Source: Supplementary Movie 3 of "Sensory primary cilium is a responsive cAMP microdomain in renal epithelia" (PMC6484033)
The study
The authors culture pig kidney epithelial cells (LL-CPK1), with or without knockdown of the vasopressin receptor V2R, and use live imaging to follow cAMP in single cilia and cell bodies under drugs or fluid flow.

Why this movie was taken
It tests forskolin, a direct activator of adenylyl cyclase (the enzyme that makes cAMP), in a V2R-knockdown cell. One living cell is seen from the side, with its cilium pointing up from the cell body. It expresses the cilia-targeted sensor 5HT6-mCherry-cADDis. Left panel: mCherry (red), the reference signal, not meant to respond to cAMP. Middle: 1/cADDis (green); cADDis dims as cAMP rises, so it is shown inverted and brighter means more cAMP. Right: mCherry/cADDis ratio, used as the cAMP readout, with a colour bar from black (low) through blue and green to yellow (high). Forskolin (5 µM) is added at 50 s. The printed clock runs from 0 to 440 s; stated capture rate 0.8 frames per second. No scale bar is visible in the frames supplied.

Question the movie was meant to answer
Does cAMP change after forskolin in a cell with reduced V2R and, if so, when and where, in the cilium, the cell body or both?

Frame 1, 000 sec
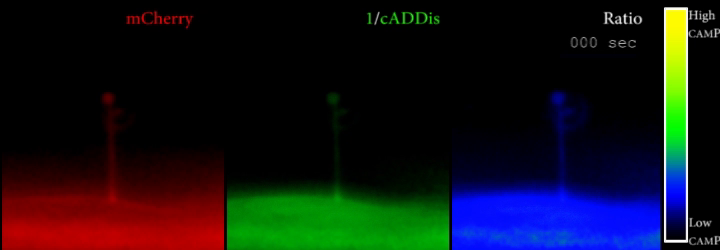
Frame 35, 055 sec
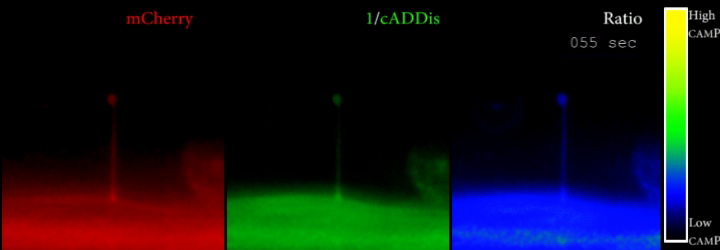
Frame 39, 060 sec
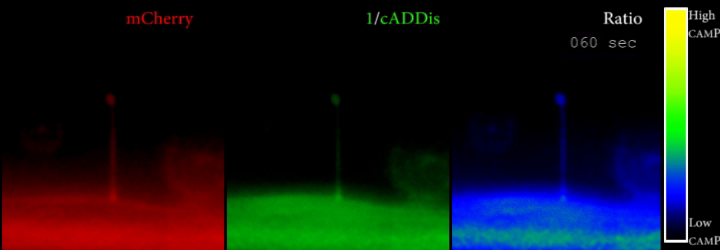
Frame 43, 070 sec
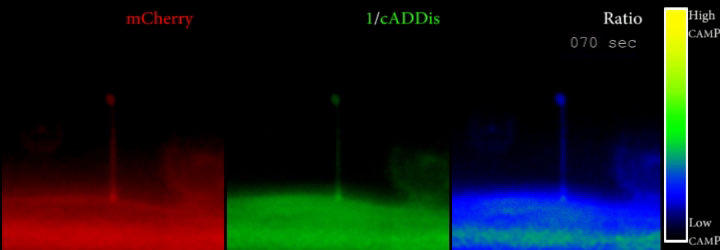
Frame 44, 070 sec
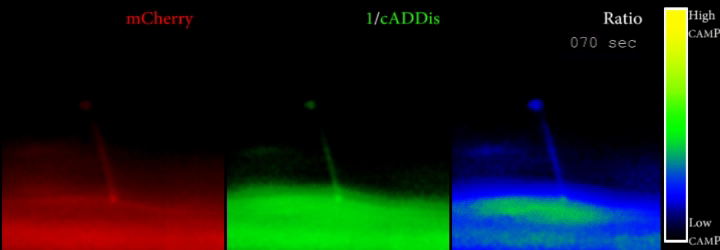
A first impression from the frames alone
The cilium's proportional 1/cADDis response may be larger than the cell body's. Frames: the cell body's 1/cADDis rises by about 40% after forskolin. The lower ciliary shaft reaches about two to three times its resting 1/cADDis at similar mCherry, and the tip about twice rest relative to mCherry (values from the earlier notes). The ratio panel hides this because it shows dim structures as low cAMP. Inference: the cilium may accumulate proportionally more cAMP (high cyclase density per volume, less phosphodiesterase, a gated base), or start from a lower resting level. Caution: background subtraction or nonlinear display can greatly inflate fold changes in a dim structure, so this is a candidate and not a measurement.

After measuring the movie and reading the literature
Bigger ciliary cAMP jump is probably display artefact
In one cell the cilium brightens proportionally more than the cell body after forskolin, but many dim areas that are not cilium do so too, and the paper's own four-experiment averages show the cell body responding at least as much, so the difference probably reflects how the movie was displayed.

Forskolin switches on the enzymes that make cAMP throughout the cell. The first reader noticed that the cilium's inverted cADDis signal grows far more, relative to rest, than the cell body's, and asked whether the cilium accumulates proportionally more cAMP. The tests that would decide this (raw counts, a cAMP-insensitive sensor, each compartment's maximum) cannot be run on these files.

The pixel observation is correct in this one cell. At unchanged mCherry the lower shaft rises from 17.5 to 44.6 display units, 2.55-fold, while the body's green-to-red value rises 1.38-fold. The tip's ratio rises 2.35-fold, but mainly because its mCherry halves.

The available control is dim material that is not cilium. Much of the haze above the cell is out-of-focus cell light and should show roughly the cell's own response (inference). Instead its fold depends on starting brightness: 3.4 in the dimmest pixels, 2.4 at the shaft's level, 1.4 in the bright body. Green against red has a dark toe and bright shoulder before and after drug, as a display offset or contrast curve would produce.

The control is not uniform. Right-hand haze matches or exceeds the shaft until about 350 s; left-hand haze stays below it in all four time windows, for example 1.88 against 2.55 early and 1.31 against 2.11 at 250-350 s. The right side may contain an out-of-focus neighbour. A ciliary excess is therefore not excluded.

The ratio panel is no better guide: between frames 53 and 54 its body index doubles with both source panels unchanged, which is a display change.

The direction repeats in 2 of 2 other agonist movies, but with clipped cell bodies. With vasopressin the shaft rises 2.72-fold and non-ciliary pixels of equal starting level 2.73-fold at 70-100 s (only 23 pixels); at 100-140 s dimmer haze falls below the shaft, and late it exceeds it. Scrambled forskolin gives no valid control.

The authors' own averages, n=4, do not show the proposed excess: knockdown ciliary ratio about 1.3 and cytoplasmic about 1.7 in Fig 6b, peaks about 1.5 and 1.7 in Fig 9. Background in thin cilia could dilute those traces, since no correction is described, so they do not prove the reverse. With the same forskolin dose, published FRET imaging found similar responses in cilium and extra-ciliary membrane (PMC3732291).

Conclusion: a real pixel difference, most probably (about 70%) display scaling of dim structures. The cause of the curve is inferred. The biological reading is not supported, and not ruled out for this cell.

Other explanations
1. True larger fractional cAMP rise in this cilium, about 15%. For: shaft exceeds left halo in 4 of 4 time windows; one of the authors' four cilia reaches about 1.9 in 1/cADDis. Against: right halo matches or exceeds it in 3 of 4 windows; authors' n=4 averages are the other way.
2. Lower resting ciliary cAMP, about 5%. For: shaft 1/cADDis over mCherry is 0.31 at rest against 0.88 in the body. Against: halo at the same mCherry is equally low (10.7-19 at mCherry 50-60), so the display toe explains it; literature summarised in PMC10226274 reports higher or equal resting ciliary cAMP.
3. Focus shift or motion, about 10% as main cause overall, but likely major for the tip: its mCherry halves at drug addition while its 1/cADDis hardly changes. Does not explain the shaft, whose early mCherry is unchanged.
4. Hard clipping of the body: excluded in this movie (0% above 250), present in the AVP and scrambled forskolin movies (82% and 39%).

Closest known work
Nearest: PMC3732291 (opened). 5 uM forskolin in IMCD3 cells with a cilia-targeted FRET sensor gave a 'similarly rapid and robust' response in cilium and extra-ciliary membrane. Same question and dose; different sensor, cell line and no V2R knockdown.
PMC6484033 (source, opened): same experiment, no ciliary excess in averages.
PMC10226274 (review, opened): summarises Jiang 2019 (equal magnitude in cilium and cytosol after V2R stimulation; small ciliary-only forskolin response in permeabilised cells) and Moore 2016 (resting about 4 uM in cilium, 800 nM in cell body). Originals not opened.
PMC9346484 (opened): forskolin raises ciliary cAMP with 5-HT6-cADDis; no fold comparison with the cell body in passages read.
PMC13281347 (opened): ciliary PKA reporter rises about 9% with forskolin.
Left as new: nothing established; only a caution about reading this movie's panels.

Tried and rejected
Trackers in checks used a wrong base position (my coordinate error) and lost tilted cilia; shaft values come from a check only. Local background subtraction cannot settle the matter, since the panel background is already near zero. The ratio panel was not used to compare compartments: its index follows green brightness (rank correlation 0.85-0.99) more than green/red (0.42-0.68), a check. My first draft said that the left halo overtakes the cilium late; the same-pixel test does not support that, and I withdraw it. Searches did not return Jiang 2019 or Moore 2016.

